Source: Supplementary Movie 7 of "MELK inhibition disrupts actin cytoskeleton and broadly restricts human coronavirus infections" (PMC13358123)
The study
The authors look for host kinases involved in infection by several human coronaviruses. They study one of them, MELK, using the small-molecule MELK inhibitor OTSSP167, and ask whether MELK has a role in the actin cytoskeleton.

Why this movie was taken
It is the drug-treated half of a live-imaging pair; a separate movie shows cells given only the solvent DMSO. Huh7 cells (a human liver-derived line) were incubated for 4 h with the fluorogenic probe SiR-actin (100 nM), which labels filamentous actin (F-actin, red), and then treated with OTSSP167 (0.2 µM). No virus is mentioned for this experiment. The exact delay between drug addition and the first frame is not stated. Single panel, laser scanning confocal microscope, 63x oil objective, one image every 2 min for 3 h; the printed clock runs from 0 to about 3 h. The file repeats frames, so only about 91 are distinct. Scale bar 10 µm.

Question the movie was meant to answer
How do the F-actin structures of Huh7 cells behave over time in the presence of OTSSP167?

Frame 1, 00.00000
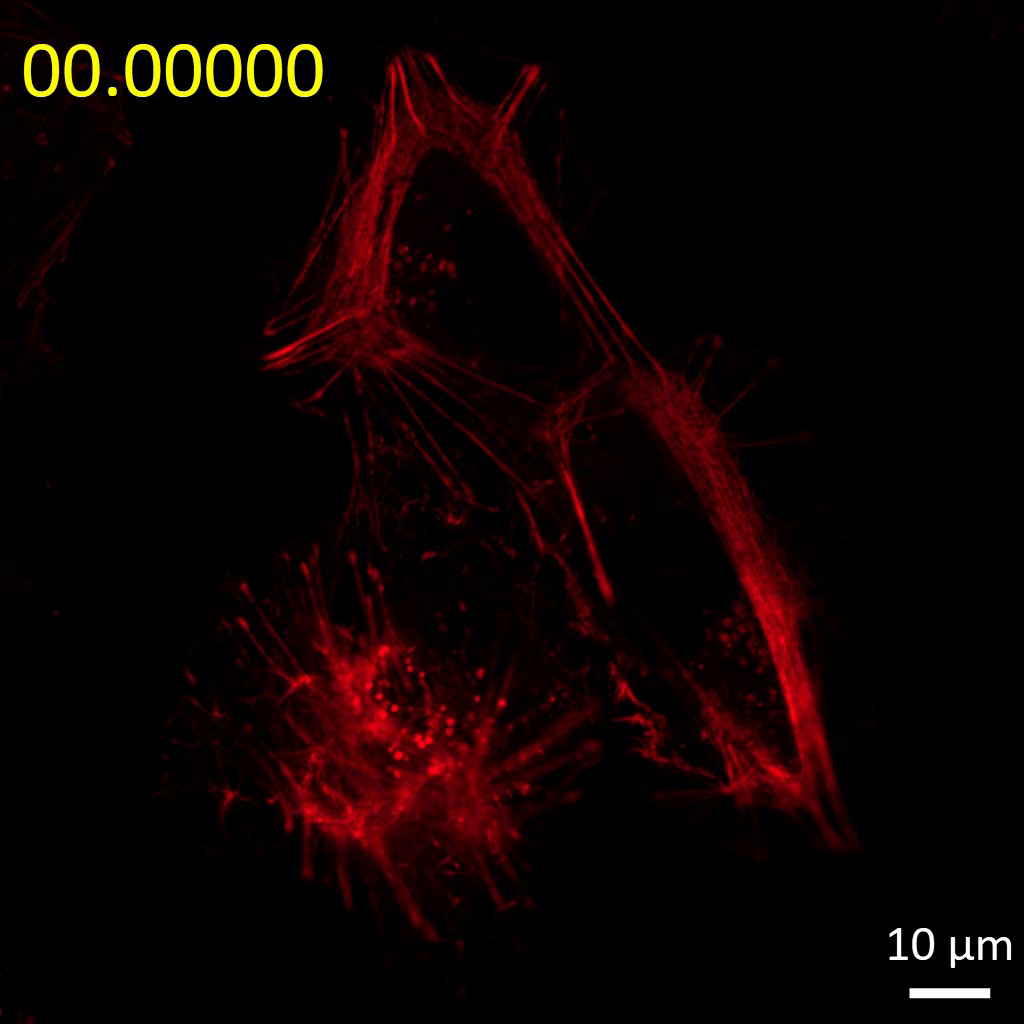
These Huh7 cells hold their shape with F-actin, which SiR-actin reports. Actin filaments normally turn over continuously: nucleators and elongation factors build them, cofilin-type proteins sever them, and myosin II pulls on bundles anchored at focal adhesions and cell-cell junctions. Stress fibres therefore carry tension, while finger-like protrusions explore the substrate. The experiment asks how these structures behave under OTSSP167, which inhibits MELK but is known to hit other kinases too. SiR-actin derives from jasplakinolide and can itself stabilise filaments, so the DMSO movie is the essential comparison.

Two neighbouring cells currently look contractile and well anchored. The upper one is framed by peripheral bundles that converge on its corners, probably adhesion sites, and the other carries a thick cable of parallel fibres along its outer edge. Thin fibres span the region between cells, and some wavy strands near the lower contact are probably slack. The third cell is organised differently, with a dense central meshwork, radiating spikes, some with bulbous tips, and few long parallel bundles. Its spikes could be filopodia or retraction fibres. Bright puncta near the cell centres may be actin on vesicles or probe trapped in endolysosomes. Because the drug delay is unstated, this may not be an untreated baseline.

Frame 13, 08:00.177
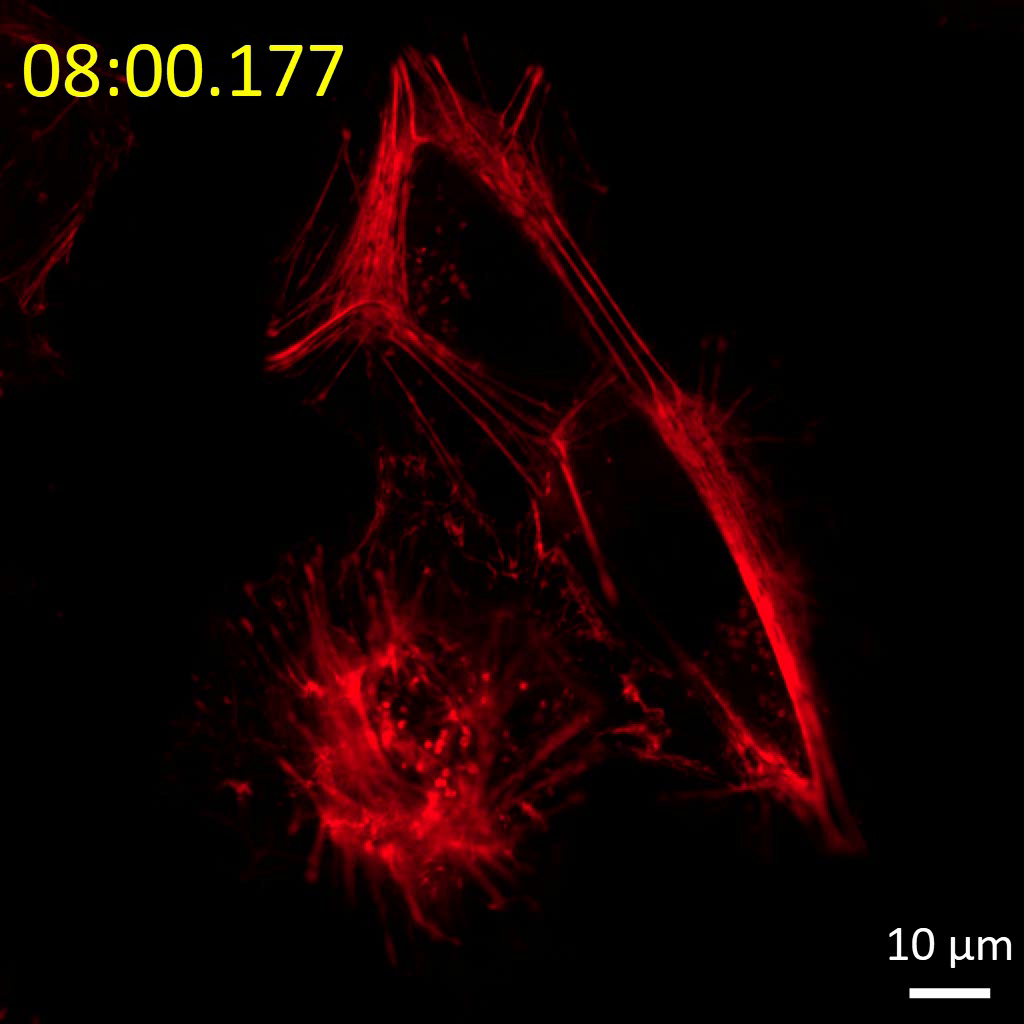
The neighbour's outer cable is contracting along its length as it narrows and brightens. The long cables' insertion slides about 2.5 µm toward the cable's lower tip, while actin in the cable's lower half slides roughly 4-5 µm the opposite way, so filaments converge between them. Myosin II pulling crosslinked filaments past each other would do this. The corner and lower tips barely move, so the ends probably stay adhered, and the lowest stretch must lengthen or gain filaments to stay connected. In the upper cell, the fanned lower fibres gather into concave strands between its corner and the shared junction, as expected of bundles under tension. The third cell gathers its meshwork into a denser, arc-like band around the puncta-rich centre, while several peripheral spikes shorten or fade.

The strands that linked the upper and third cells thin out, and a beaded, scalloped margin gradually emerges between them. This could be the third cell's edge reorganising as the contact remodels, but membrane is not labelled.

SiR-actin brightens in nearly every cell, including the one at the field's margin, so more probe binding or a focus shift could contribute; more polymer is not established. Actin clearly remains dynamic, but only the DMSO cells can show whether OTSSP167 drives this.

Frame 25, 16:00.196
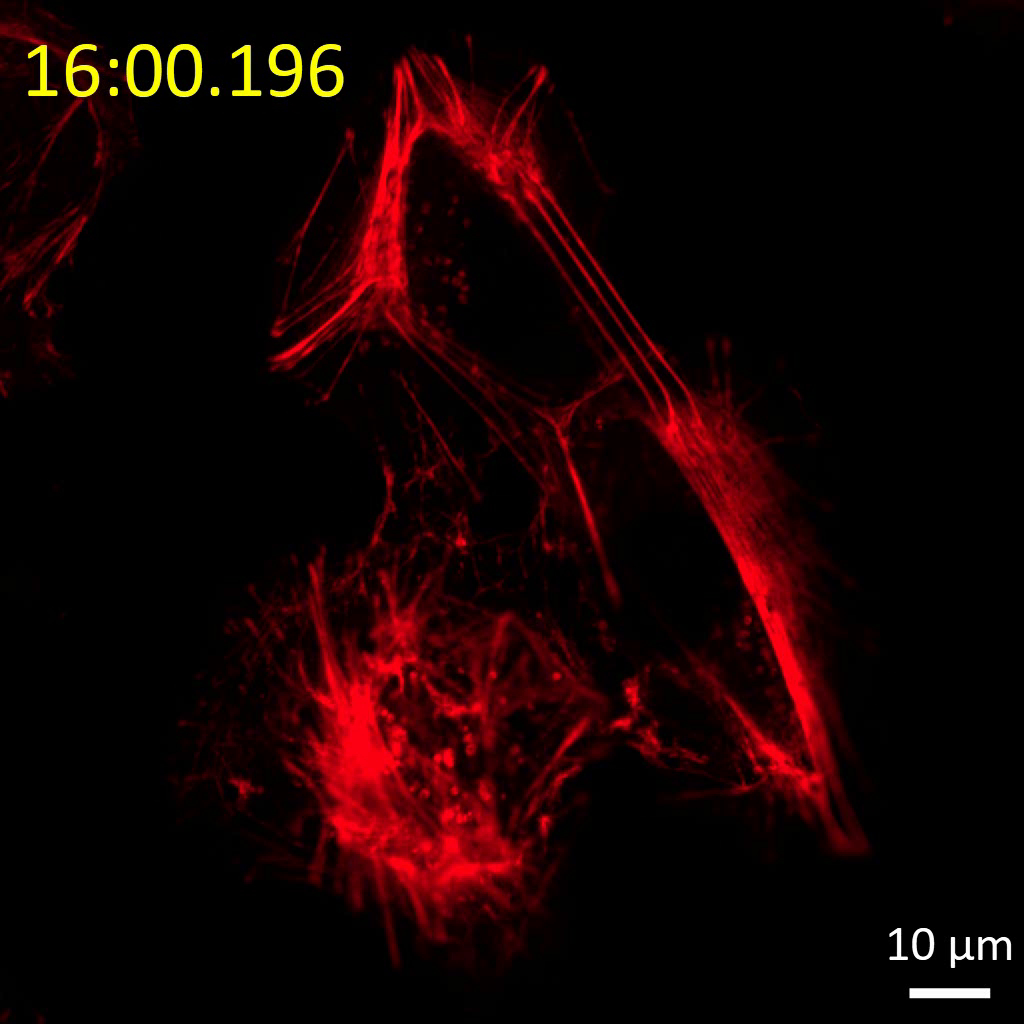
The cells are now redistributing F-actin between structures rather than uniformly tightening. In the upper cell, the side bundle condenses, but the concave strands running to the shared junction thin and dim, and the arched bundle at the lower corner flattens toward the cell. Its tips stay put, so the adhesions probably hold while that edge loses or redistributes filaments. The neighbour's outer cable loosens in its upper part into a broader fan of fine fibres, yet the insertion keeps sliding, by about another 2.5 µm. Actin in its lower half stops moving upward at about 12 min and begins to turn back, so the lower segment is probably becoming the stronger puller.

The third cell changes most: F-actin concentrates into a compact mass on one flank, while the opposite side gradually shows straight bundles meeting at angular nodes. Its lower margin also fills with F-actin between the old spikes, moving the labelled edge roughly 7 µm outward. Crosslinking and myosin pull could sort the meshwork, and new assembly or spreading could fill the margin, though a focus shift could also reveal actin already there. The scalloped margin breaks into a delicate web, consistent with local disassembly or retraction. Whether OTSSP167 causes this remains open.

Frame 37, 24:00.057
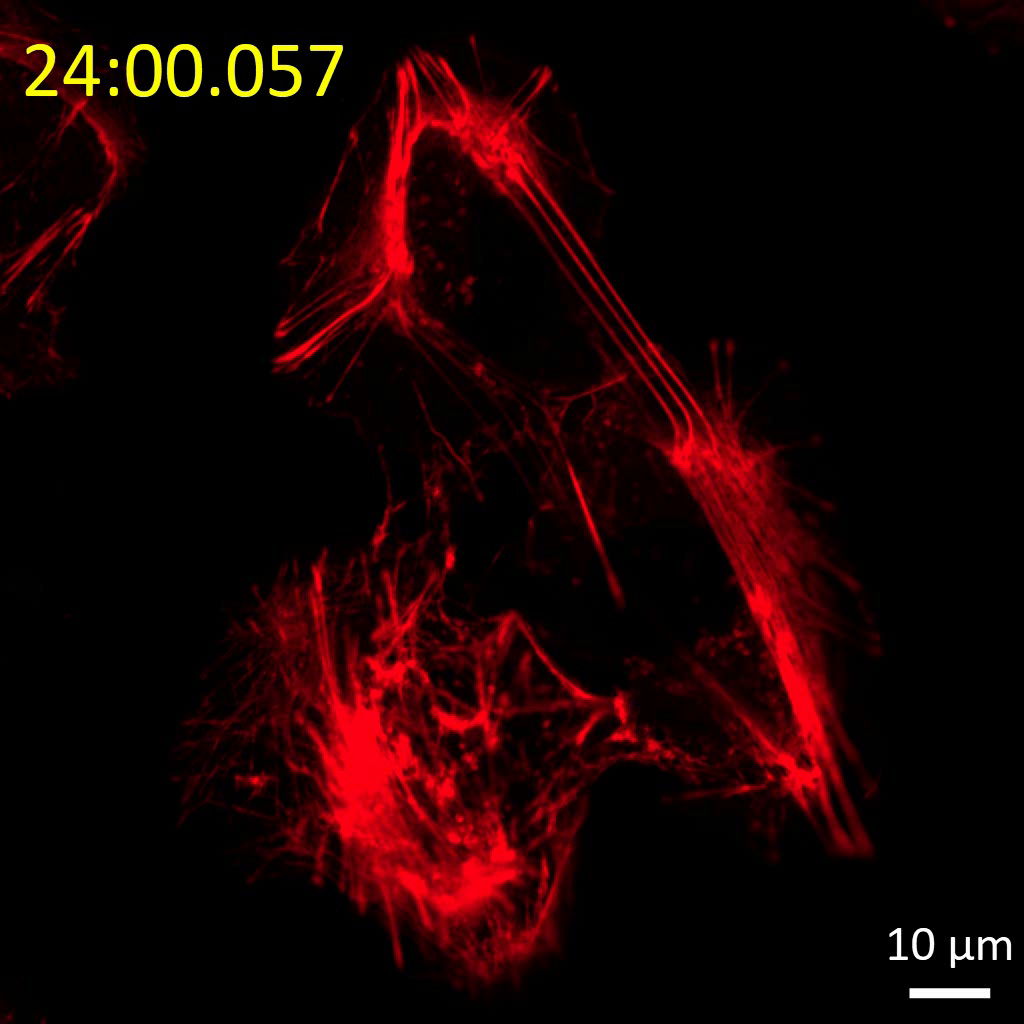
The third cell is consolidating F-actin along the side facing its neighbour and extending it at the opposite, lower margin. Beside the neighbour, diffuse bundles sharpen stepwise into a concave arc between two nodes that stay nearly fixed. This shape is expected when a contractile bundle bears tension between adhesions, so myosin pull plus crosslinking is likely. At the lower margin, an actin-rich lobe moves roughly another 5 µm outward and passes the old spike tips, probably by assembly or spreading. The web toward the upper cell is reduced to a few strands, while fine filaments become clearer on the outer flank, either through assembly or a small focus change.

The upper cell compacts its side bundle further, but its strands toward the shared junction and the branched junctional actin keep fading. The straight bundle below the junction stays bright while its upper connection thins, suggesting uneven disassembly rather than general F-actin loss. The insertion of the long cables shifts about 3.5 µm along the neighbour's outer edge, and a dense spot midway along that edge now moves the same way by a similar distance. The cable's lower segment is probably shortening and drawing both along. Corner anchorage still holds.

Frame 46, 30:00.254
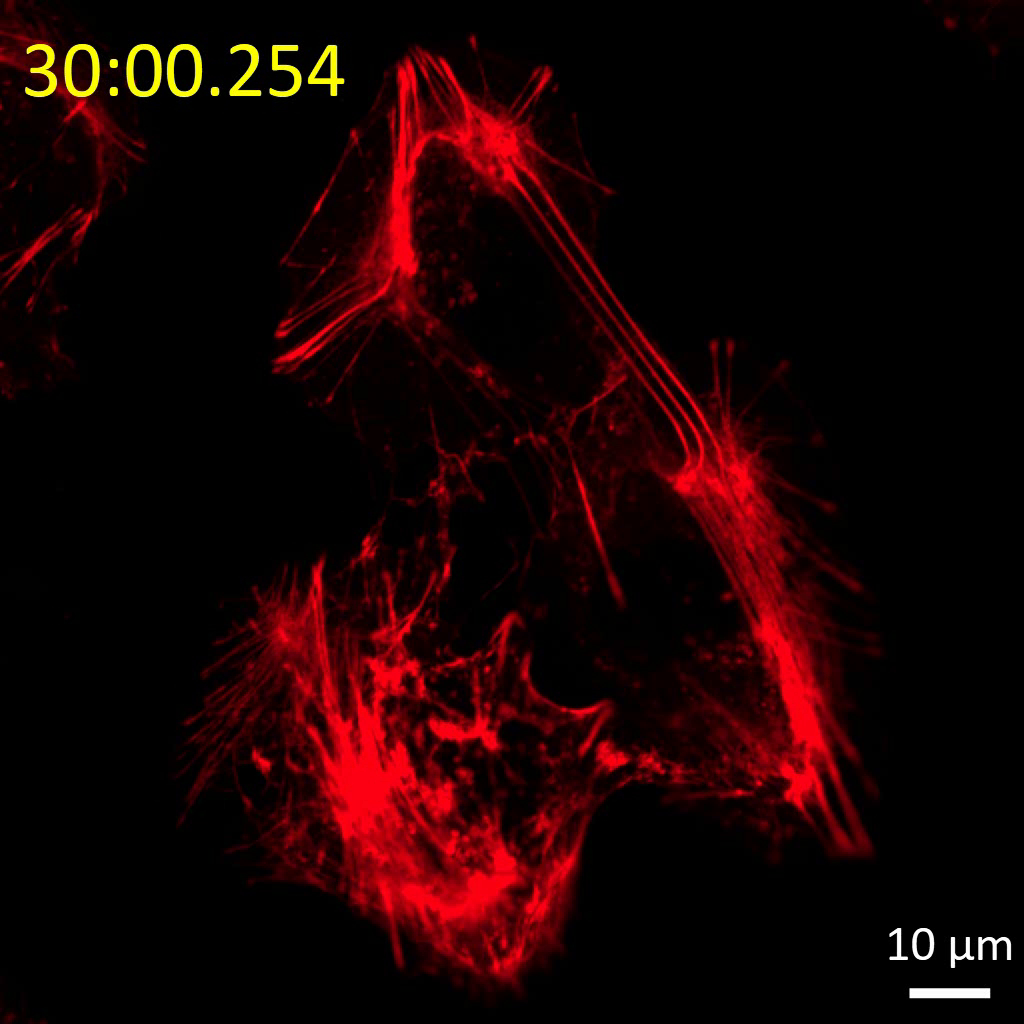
The neighbour's outer cable is shortening, which supports the earlier guess about the moving insertion. This insertion and a dense spot midway along the cable each slide roughly 3 µm toward the lower tip, which stays put. Myosin-driven contraction of the lower segment would do this, while the upper cell's long cables extend or are drawn along. At the same time a diffuse actin signal spreads through the neighbour's body and roughly doubles, leaving the probable nucleus dark. This could be thin cortex or short filaments freed from bundles, although a small focus change could bring it into view.

In the third cell, the arc deepens stepwise. Its contact-side end stays in place as a bright actin patch there splits off and slips several micrometres along the contact; its other end separates from the apex strand. The greater curvature could mean stronger inward cortical pull or weaker tension along the arc itself, so it need not mean a stronger bundle. On the opposite flank, fine filaments become straighter and radiate from a compact focus, consistent with bundling, although focus may contribute.

The upper cell's strands toward the shared junction break into beads, and a branched, beaded web persists between cells, probably through local disassembly or retraction.

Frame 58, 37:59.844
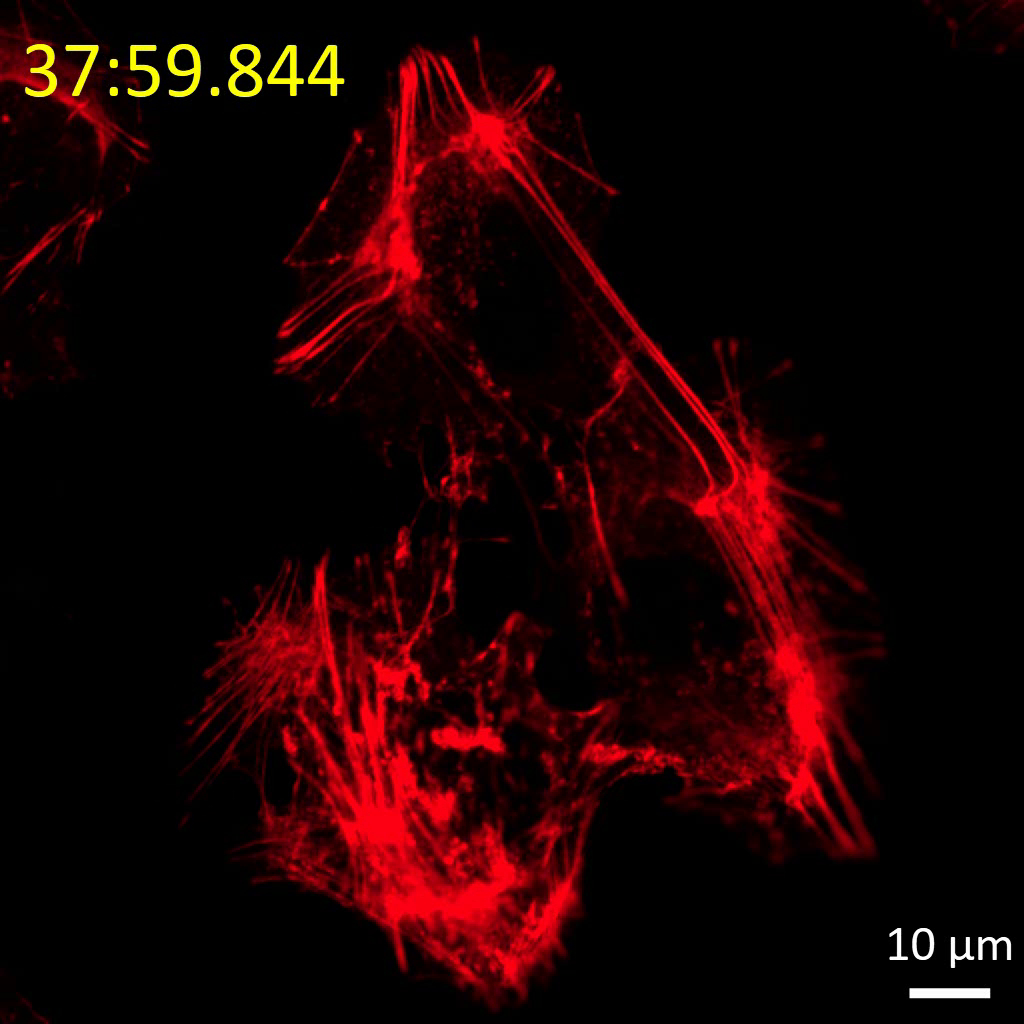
The neighbour's outer cable keeps contracting, and the shortening is now clearly local. The cable insertion and the midway dense spot both advance about another 4 µm toward the lower tip, yet the spacing between them hardly changes. The lower segment is therefore probably the myosin-driven motor, towing the upper segment and stretching the upper cell's long cables, which draw closer together without breaking. Nearby spike tips barely move, so the cable seems to slide past fixed substrate contacts.

The third cell resolves its compact mass into thick, separate bundles, converging on a focus several micrometres farther from the upper cell. This fits bundling and contraction, with some help from focus possible. The small focus on its flank spreads instead, and the concave arc fades with its shape nearly kept, while the contact-side actin patch elongates into a strand.

The upper cell loosens the upper part of its side bundle and its arch becomes beaded, suggesting local disassembly. The straight bundle below the junction now joins the junctional branch, so its upper connection was not simply being lost.

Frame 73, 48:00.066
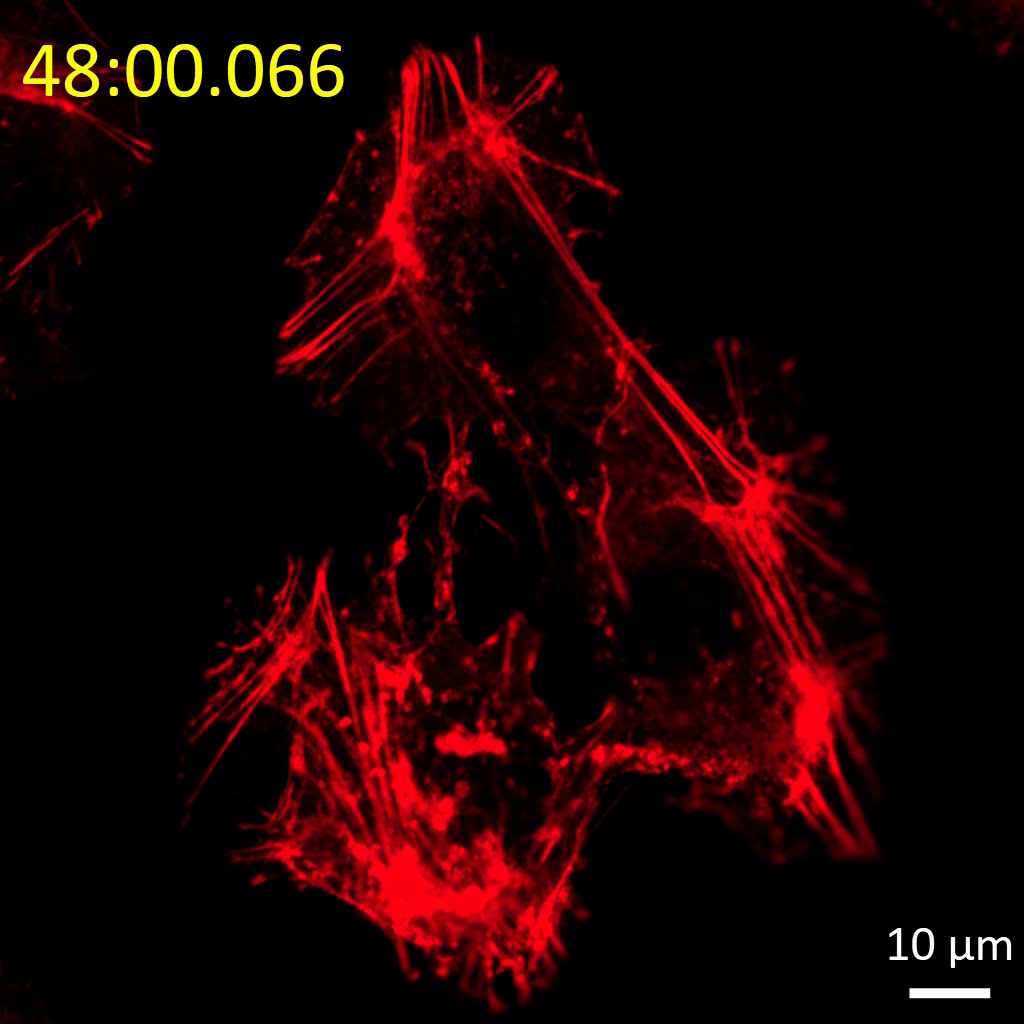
The third cell is pulling its F-actin toward the margin farthest from its neighbours. The bundles' focus travels steadily, roughly 7-8 µm, and joins the dense mass there, while their opposite tips stay nearly fixed. The bundles therefore span a longer distance as the focus moves, so actomyosin contraction in the mass probably tows them. On the flank, the fan condenses late into a few discrete bundles, reversing its earlier spread. The bright central bar hardly changes, suggesting slower turnover or stronger crosslinking.

The concave arc breaks up after about 42 min, and the web resolves into two thick beaded strands bordering wider gaps. This fits continued retraction leaving tethers.

The upper cell's long cables draw closer together, but their insertion and the neighbour's dense spot now advance only about 1-3 µm, so shortening has slowed. The junctional branch loses its link to the bundle below, which turns wavy, consistent with released tension. Local disassembly or a rupture could explain this.

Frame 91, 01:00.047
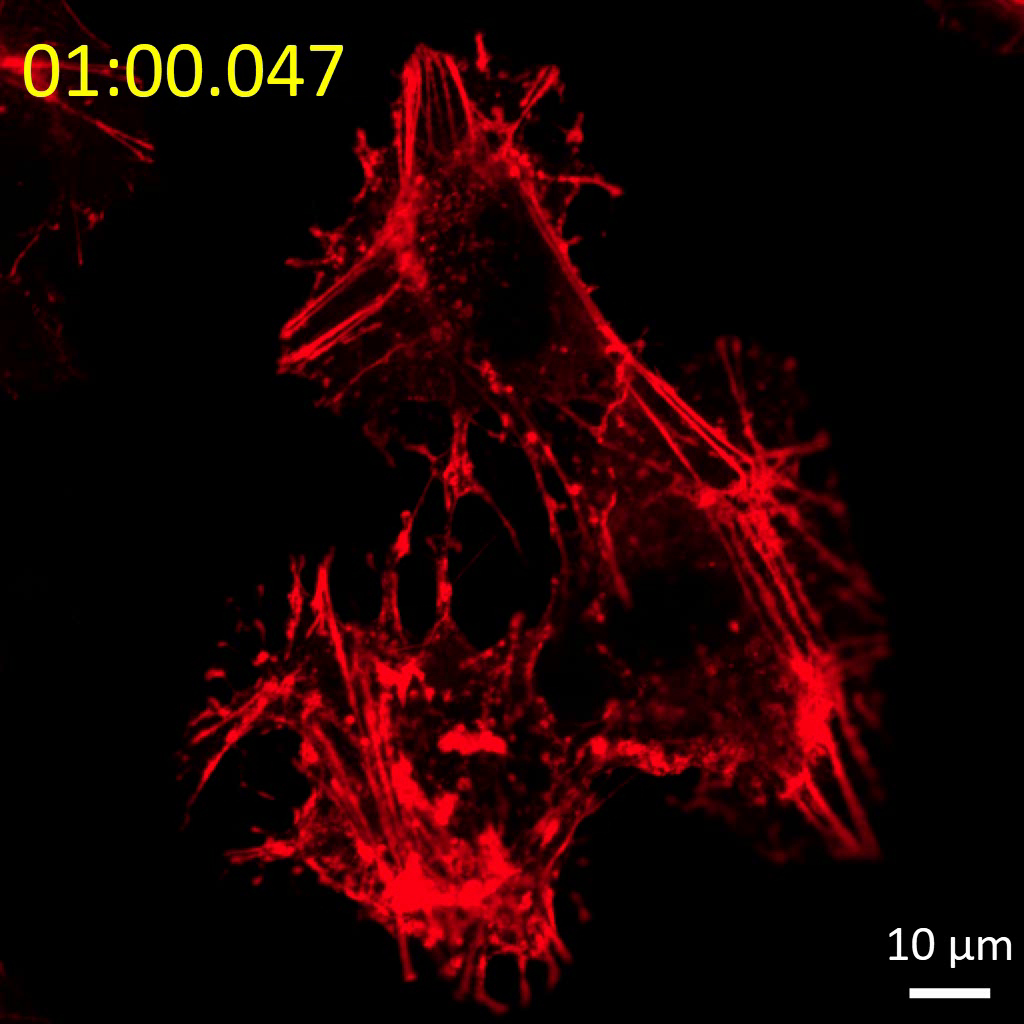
The cells are shifting from contracting their bundles to withdrawing their margins between points that still hold. The upper cell's side and corner edges gradually hollow into concave curves, leaving short, branched, beaded spikes whose tips hardly move. The third cell's flank does the same, its fan breaking into short pieces and isolated puncta beyond the edge. These are probably retraction fibres and actin left at old adhesions, though membrane is unlabelled.

Tension in the long cables is probably falling. The neighbour's insertion stops advancing and slips back about 2 µm toward the upper cell, while the segment below it splays into thinner strands. The upper cell's dense nodes also dim and loosen. Reduced myosin pull or crosslinking, or filament disassembly, could explain this.

The third cell's bundle focus stays put and its dense mass becomes patchier, so towing has stalled. Between cells, beaded tethers now border smooth, rounded gaps, supporting continued retraction. Attribution to OTSSP167 still needs the DMSO movie.

